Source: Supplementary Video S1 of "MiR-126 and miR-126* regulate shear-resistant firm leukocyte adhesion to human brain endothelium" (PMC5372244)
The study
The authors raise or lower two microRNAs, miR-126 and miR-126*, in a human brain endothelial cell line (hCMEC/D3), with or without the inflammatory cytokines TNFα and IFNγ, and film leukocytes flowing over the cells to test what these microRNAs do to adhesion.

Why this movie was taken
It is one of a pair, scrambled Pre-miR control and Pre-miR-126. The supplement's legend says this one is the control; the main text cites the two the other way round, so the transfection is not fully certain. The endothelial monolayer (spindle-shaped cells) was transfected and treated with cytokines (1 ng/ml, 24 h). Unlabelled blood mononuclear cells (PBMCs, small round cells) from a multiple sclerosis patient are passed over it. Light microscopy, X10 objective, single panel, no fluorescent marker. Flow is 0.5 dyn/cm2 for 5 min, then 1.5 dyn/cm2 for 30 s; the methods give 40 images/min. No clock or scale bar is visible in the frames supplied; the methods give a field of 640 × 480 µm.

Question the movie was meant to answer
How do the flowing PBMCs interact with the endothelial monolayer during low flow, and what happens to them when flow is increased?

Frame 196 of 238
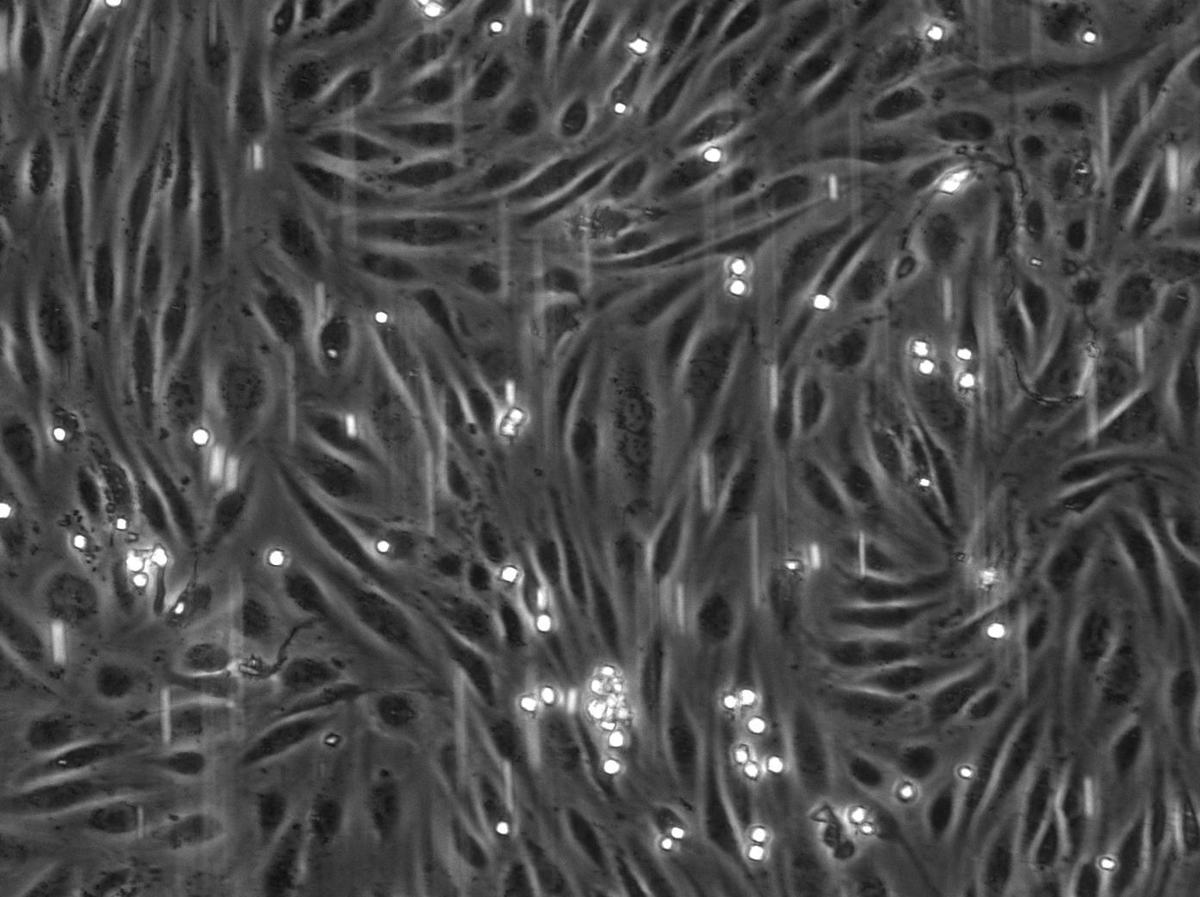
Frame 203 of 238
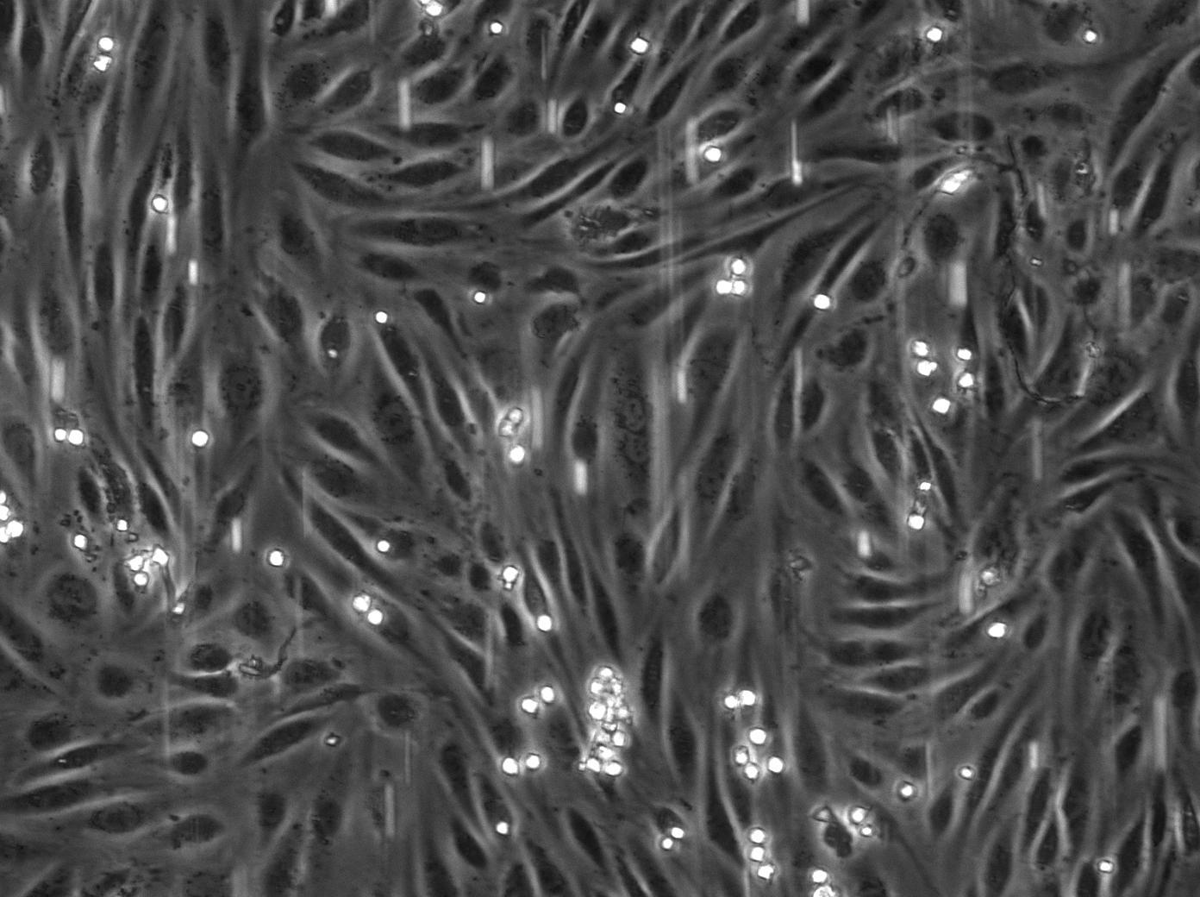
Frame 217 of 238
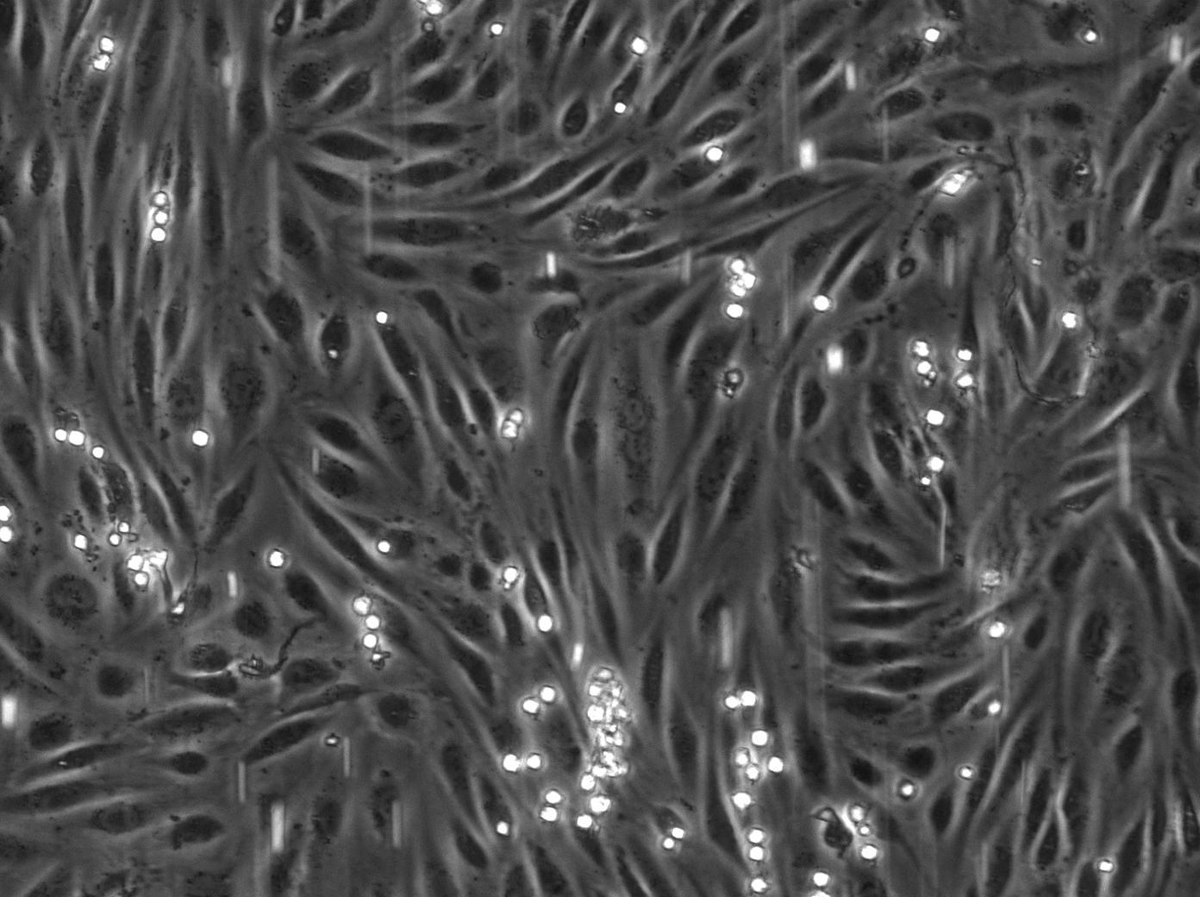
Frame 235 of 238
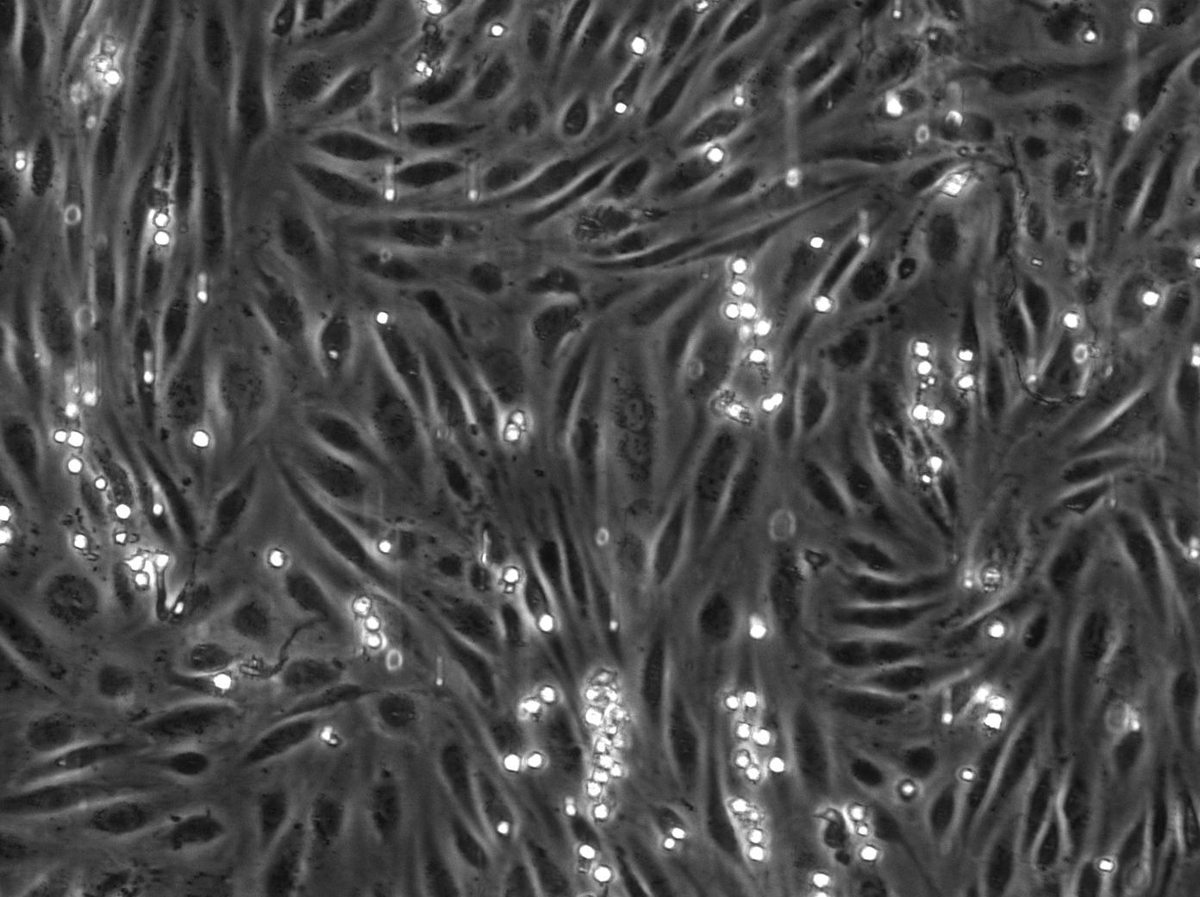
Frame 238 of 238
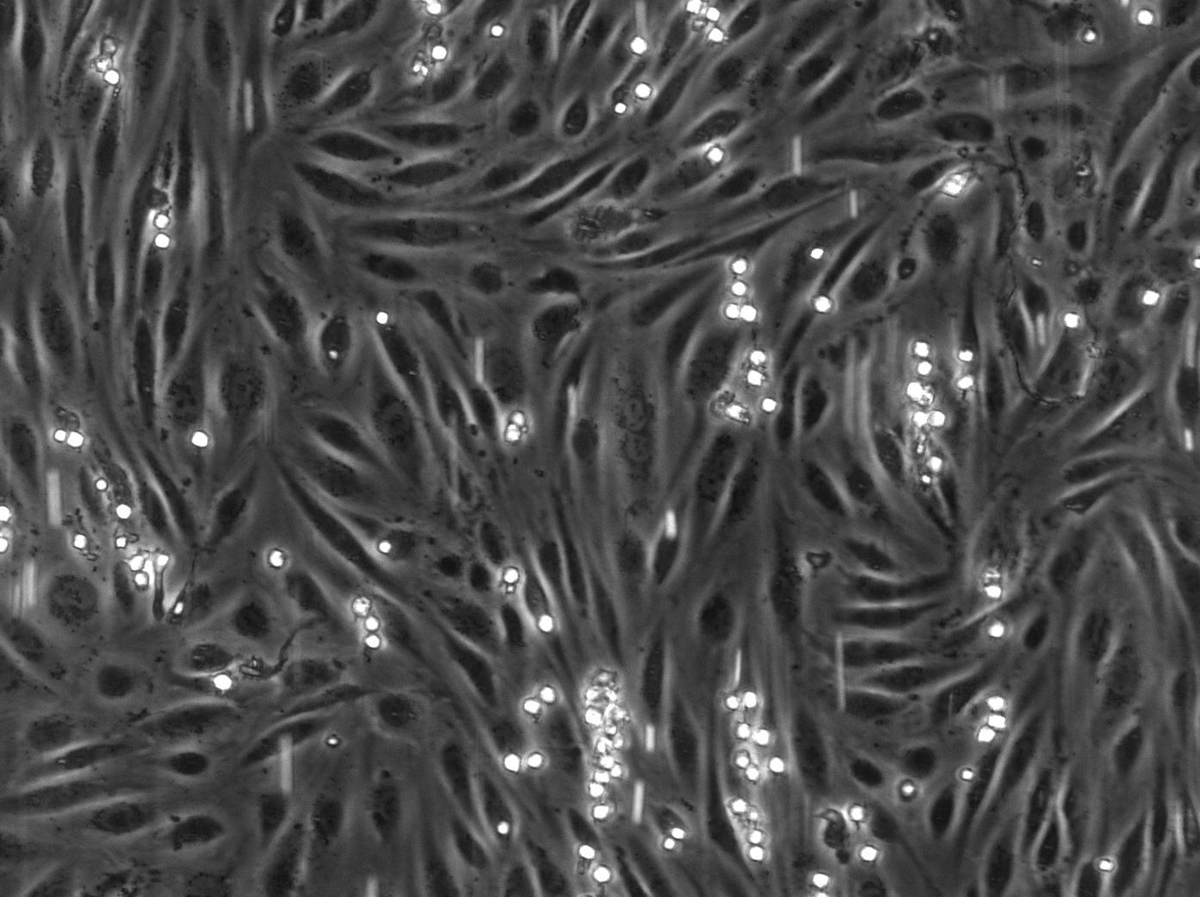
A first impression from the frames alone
The darkened PBMC seems to keep moving, now mostly across the flow toward the fan. Seen in the close-ups: after turning dark at about frame 203, the body shifts by very roughly 8 µm toward the fan by frames 235-238 while changing from an irregular patch to a compact angular outline. Nearby endothelial landmarks do not make the same shift. Inference: continued movement after the optical change argues for a living, spread or subendothelial cell that has turned from upstream to crosswise migration, perhaps following the edge of an endothelial cell. My earlier notes stopped at the dark transition. The distance comes from contact sheets.

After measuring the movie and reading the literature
A darkened immune cell keeps crawling, across flow
One immune cell that landed on a layer of brain blood-vessel cells dimmed, flattened and then crept 7 to 9 micrometres, mostly sideways to the flow, within a minute; it may have slipped under the layer, but this movie cannot show that.

What cannot be settled comes first: the movie has no depth information and no visible junctions, so whether the cell is under the sheet or follows a border is untested. The sense of flow along the vertical axis also stayed unresolved, so I do not claim upstream movement.

One mononuclear cell arrests on the cytokine-treated endothelium at frame 148, on a site empty just before. It stays phase-bright for about a minute and creeps some 6 µm up the image. Its bright area then shrinks from about 127 pixels at frame 177 to 35 at 201, while a dark flat lobe grows from its right side and takes over. The dark body is therefore the same cell.

The first reader's main claim holds for this cell: after darkening it keeps moving. A darkness-weighted centroid gives about 9 µm across and 2 µm up between frames 203 and 238; a filled outline without frame selection gives 7 and 2 µm. Both edges advance, so it is not one-sided spreading, and endothelial landmarks hold still apart from isolated poor fits. The turn is not at the darkening: the cell heads mainly up until about frame 214, and only then sideways.

Active crawling is well supported. Passage through the sheet is inferred, at about 60%. Loss of phase brightness is the accepted sign, and this cell does not brighten again. Against it, a published protocol warns that flattened cells on top also darken, unevenly; this cell has a grey centre, short-lived protrusions and a solidity down to 0.55, and was followed for less than a minute.

It is the only such case. Of three darkened cells with usable tracks in this movie, one moved; the other two shifted by 1.5 µm or less, though over only 8-12 frames. Tracking failed for two more, and the other movie shows no clear sideways crawl.

In the text, figures and supplement examined, the source paper counts adhered cells and does not report this. The nearest known work shows T cells crawling dark beneath brain endothelium under flow; others describe upstream movement giving way to random movement and wandering around focal adhesions beneath endothelium. What is left as new is one instance with a patient's cells on this cell line. It is real but ordinary, with a practical caution: counting only small round white cells could miss those that have darkened.

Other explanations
1) Flattened cell crawling on the apical surface: about 0.35. For: uneven contrast, protrusions, low solidity, short follow-up. Against: steady one-way swap of bright cap for dark lobe; no re-brightening to the end. 
2) Asymmetric spreading only (the stated refuter): about 0.03. Against: the left edge also advances about 10 px. 
3) Different material or a second cell: about 0.02. Against: frame-by-frame continuity. 
4) Drift or focus change: under 0.01. 
5) Passive pushing by flow: about 0.02. Against: the late motion is crosswise to the vertical flow axis. The timing of the shear step is unknown, so a contribution of increased shear to the turn is not excluded.

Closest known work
Nearest: PMC3560242 (opened, passages): T cells on TNF-stimulated mouse brain endothelium under flow, 10x phase contrast; bright cells crawl above, dark cells crawl beneath. Same sequence; differs in species and sorted CD4 cells. Left as new: one instance with MS-patient PBMC on hCMEC/D3, with a late sideways turn. 
PMC6527389 (opened, passages): human CD4 T cells on HUVEC go upstream, then more randomly, partly through transmigration; tracking stopped at the phase change. It cites earlier work in which ICAM-2 alone lets cells migrate perpendicular to flow. 
PMC5810271 (opened, passages): T cells crawl beneath endothelium, flattened and slower, through gaps between focal adhesions. 
PMC8167051 (opened, passages): neutrophils beneath HUVEC turn often, around focal adhesions. 
PMC9254146 (opened, passages): transmigration criteria and the flat-apical false positive. 
PMC10204262 (opened, passages): most human Th1 and Th1* cells cross a stimulated human brain-like endothelium under flow. 
PMC4888311 (opened, passages): same group and assay with miR-155; adhesion counts.

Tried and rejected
Flow sense: pair counts leaned down (82 vs 37), but a constant-velocity triplet test with shuffled controls had too few events; the upstream claim was dropped. The automatic dark centroid jumps when flowing cells cross (217, 220-221, 224-228, 234); those frames were left out of the fits, and a second method without frame picking gave a smaller shift, 7.1 µm. The first arrest detector caught endothelial edges; the stricter one still includes clumped cells. Frame differences did not reveal the shear step. Tracks of two other dimming cells failed.

